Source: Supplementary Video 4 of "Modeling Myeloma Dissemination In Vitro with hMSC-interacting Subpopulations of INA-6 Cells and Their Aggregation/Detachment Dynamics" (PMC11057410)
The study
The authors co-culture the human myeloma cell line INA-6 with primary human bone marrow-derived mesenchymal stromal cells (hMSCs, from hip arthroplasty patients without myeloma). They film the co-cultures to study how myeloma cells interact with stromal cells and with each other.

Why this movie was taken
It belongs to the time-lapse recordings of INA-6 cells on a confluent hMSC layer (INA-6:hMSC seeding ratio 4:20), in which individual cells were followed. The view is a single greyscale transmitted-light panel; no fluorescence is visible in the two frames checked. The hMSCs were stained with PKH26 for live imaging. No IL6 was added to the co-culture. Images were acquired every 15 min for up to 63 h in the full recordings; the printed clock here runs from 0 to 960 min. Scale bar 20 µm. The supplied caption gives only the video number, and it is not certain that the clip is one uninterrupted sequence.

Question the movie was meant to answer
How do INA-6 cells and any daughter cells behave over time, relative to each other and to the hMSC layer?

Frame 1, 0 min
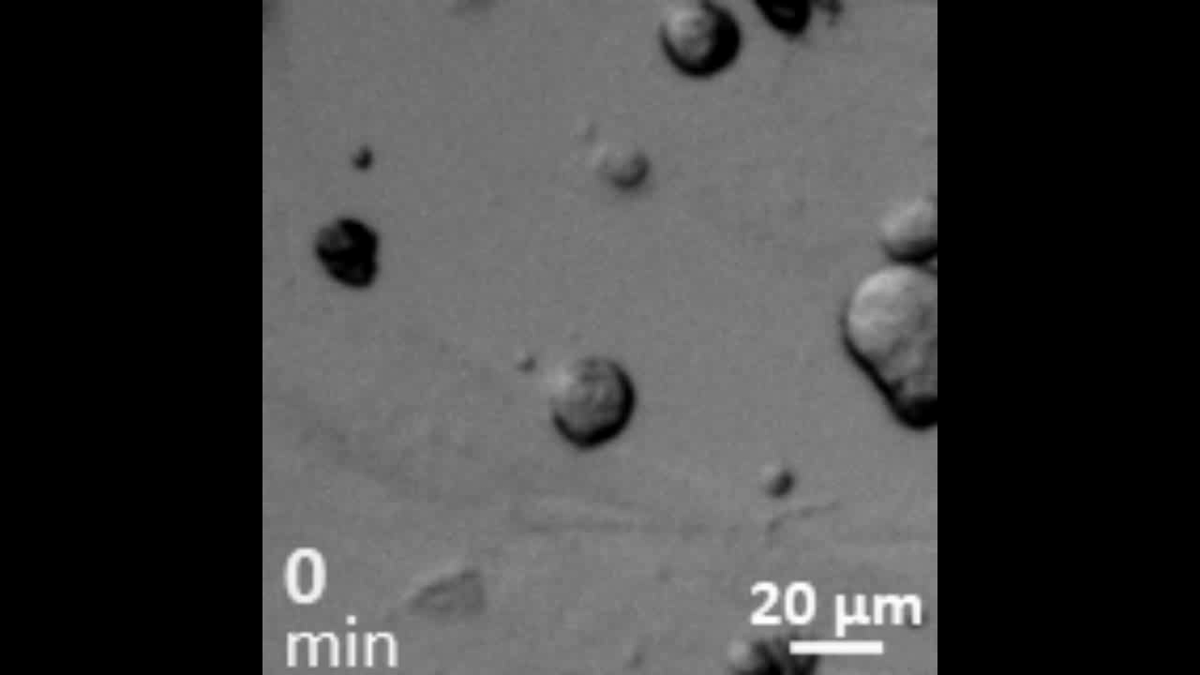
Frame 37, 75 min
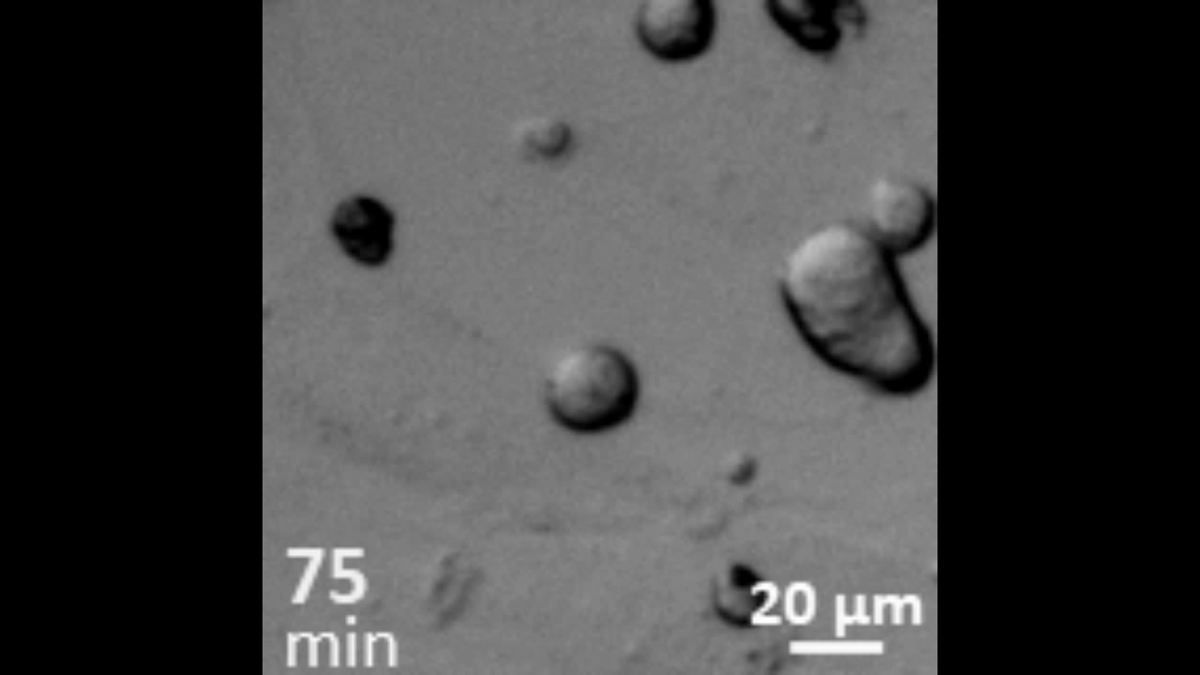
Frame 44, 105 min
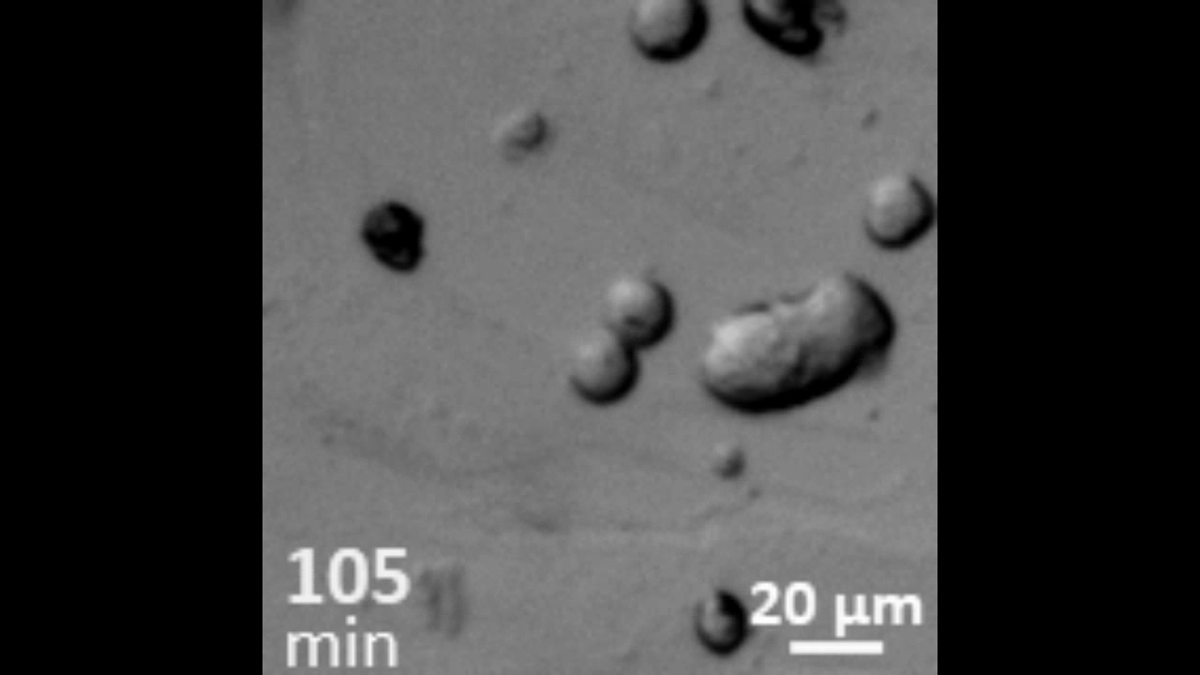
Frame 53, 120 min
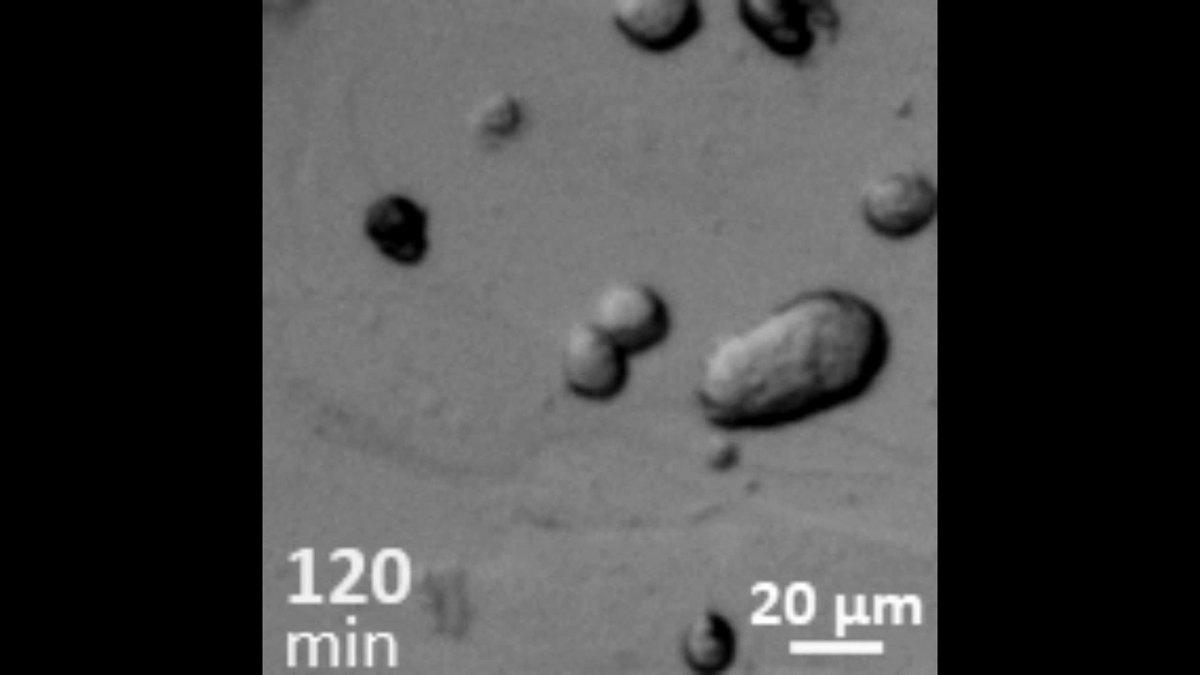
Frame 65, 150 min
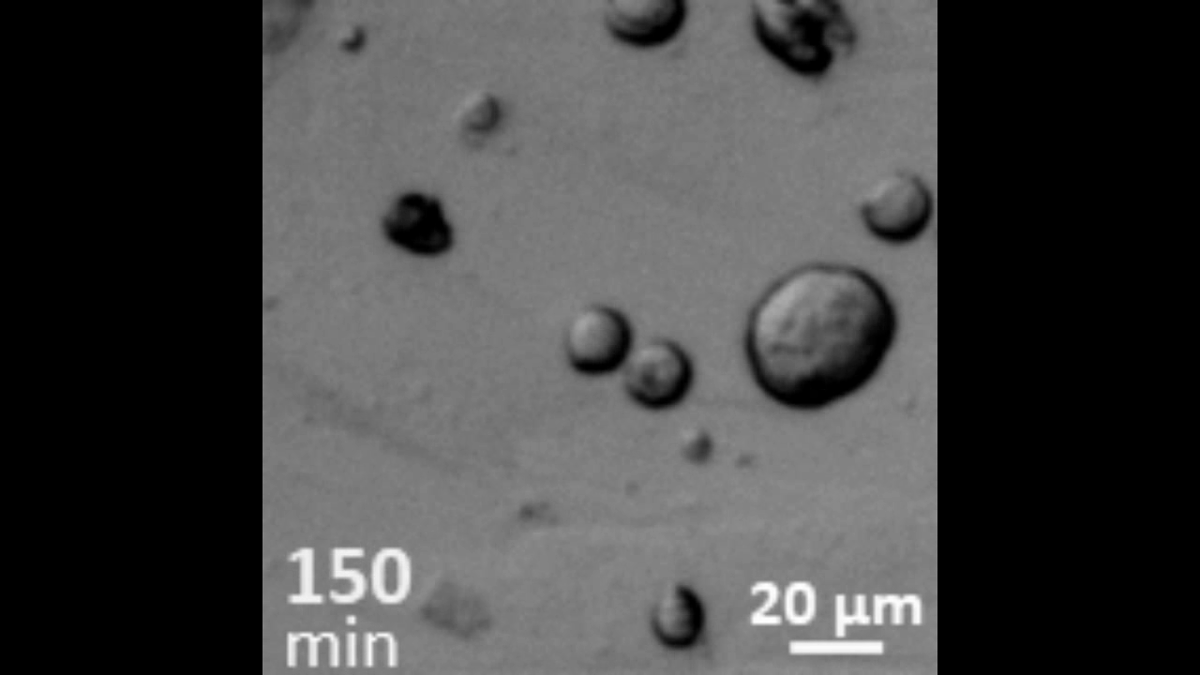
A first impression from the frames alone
A corpse and a pale particle are carried steadily to a newly textured, ripple-like stromal region while the rest of the field stays put. Seen: the pale sphere drifts in one direction, roughly 45 µm over the first 210 min, arriving beside the shrunken cell. The two then move in near parallel toward the upper margin between about 270 and 330 min. From about 165 min the corner they approach shows a rough, pleated texture, with arc-like ripples near the corpse at 375–465 min, fading by about 570–600 min. Debris below the sisters hardly moves. The notes treated the drift as generic passive motion. Persistent, local, converging transport with visible membrane texture would fit dorsal ruffling and rearward surface transport by one hMSC, possibly handling a corpse. Rearward particle transport is known in fibroblasts, and marrow stromal cells are reported to take up apoptotic cells. No engulfment is seen: the corpse later leaves.

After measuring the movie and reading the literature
Dead cell and particle drift over moving stroma
In one movie of a myeloma–stroma co-culture, one dead cell and one small pale ball slowly converge and then travel together to a rough, shape-changing patch; the rest of the field is not still, so a moving cell layer is the simplest explanation, but it could not be tested for the shared last leg.

The test that would settle this, whether the stromal layer moves with the corpse and sphere on their shared last leg, came out at chance in 0 of 3 patches, with only six images. Membrane label, inhibition and fast imaging do not exist for this clip. The cause is therefore untested, and everything below concerns one corpse, one sphere and one patch in one movie.

What is seen is clear. Across 65 distinct images the pale sphere travels 49 µm in 210 min almost straight, pauses, then goes 20.7 µm upward. The shrunken corpse first goes 24 µm to the right, against the sphere, and then has the same net 20.7 µm last leg, less straight. Their separation falls from 66 to 15 µm. The corner they approach has a dark edge from about 90 min, is wrinkled by 135-165 min and is nearly plain from 600 min. By 135 min the sphere had already gone 34 µm.

The still background is not confirmed: the debris below the sisters moved 21 µm in the first 210 min, although it almost stopped later. At 195-390 min, 3 of 3 left or near-pair layer patches moved upward at 0.04-0.12 µm/min, while a right-hand patch moved down. These are uncorrected tests on overlapping regions, and the upward motion was not significant at 390-600 min. Layer carriage is the simplest account, at about 50%, but the pair moved faster, at 0.28 µm/min.

The patch changes more between images (correlation 0.38 and 0.64) than the collapsed large body at 345-465 min (0.95), which suggests a live surface. The same body later falls to 0.81 and the ranges overlap, so another cell dying or spreading is not excluded. Known rearward bead transport is ten times faster, and dorsal ruffles change within minutes; 15-min images cannot identify either. Uniform convection, suggested by the authors for detached cells, does not fit opposite headings.

Of three other movies, none shows the combination, and one is too coarse to test. In Video 2 at least 20 of 291 unverified features moved 20 µm or more persistently; in Video 3 the four usable tracks moved at most 12.4 µm in 210 min.

The source paper, in the text searched, Figs 1-3 and 7, Methods and supplementary captions, does not report it; division recordings used unstained hMSCs. Corpse gathering by astrocytes is the nearest published result, and uptake by marrow stromal cells is known. What is left is a single unexplained example of a known kind.

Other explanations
1. Dorsal ruffling with surface transport by one hMSC, about 25%. Needed tests (membrane or actin label, inhibition, fast frames) cannot be run. For: remodelling patch, arcs at about 405-540 min, common 20.7 µm net last leg, pair faster than measured layer. Against: most of the sphere's first leg precedes visible texture; opposite starting headings; no boundary or engulfment seen. Beads on 3T3 lamellipodia move at 46.6 nm/s (2.8 µm/min), ten times faster; circular dorsal ruffles recur in 5-6 min, unresolvable at 15 min.
2. Patch is another dying, spreading or phagocytic cell, about 18%. For: it enters as a dark body, and the large body in this field also wrinkles; correlation ranges overlap. Against: faster remodelling than the body at 345-465 min.
3. Free convection, about 4%. The authors suggest it for detached cells in Video S1. Against: opposite x-headings, slow speed, pauses.
4. Stage drift or splice, about 3%. Against: regular cadence and opposite headings; small shared offsets are not excluded.

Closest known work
Nearest: PMC3312890 (opened, passages): astrocytes gather free-floating debris and corpses in time-lapse and engulf them. Same: adherent non-professional cells gathering corpses. Differs: cell type; engulfment shown.
PMC10349065 (opened, passages): mouse and human marrow stromal cells take up end-stage neutrophils. Same: cell type. Differs: uptake rather than surface carriage.
PMC5299216 (opened, passages): beads carried rearward on fibroblast lamellipodia, ten times faster.
PMC4289068 (opened, passages): circular dorsal ruffles on fibroblasts, minute-scale.
PMC11057410 (source, opened): not reported in what I read.
Left as new: one example of slow converging movement of a corpse and a particle on marrow stroma, with cause untested.

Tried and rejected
Corrected from my first version: 'layer a quarter as fast' is now a range; Video 3 tracks '6-14 µm' was wrong (one kept track has 21.8 µm net over the whole clip, persistence 0.37) and is replaced by the 210-min maximum; 'layer motion explains most of it' is withdrawn. Patch and ensemble PIV: at shuffle level. Dot linking: 72 links, too few. Global registration: correlation 0.2-0.35, not evidence of stage drift. Velocity fits at 0-210 min, including leftward flow along the sphere path (-12, the search limit) and rightward flow near the corpse (+10), resemble the objects' own motion and may be mask leakage, so they are not used as support. Downward motion in the right patch and rightward motion left of centre at 195-390 (+6, p 0.04) mean the field is not a uniform upward flow. Corpse threshold track after about 375 min merges with the patch and was not used.

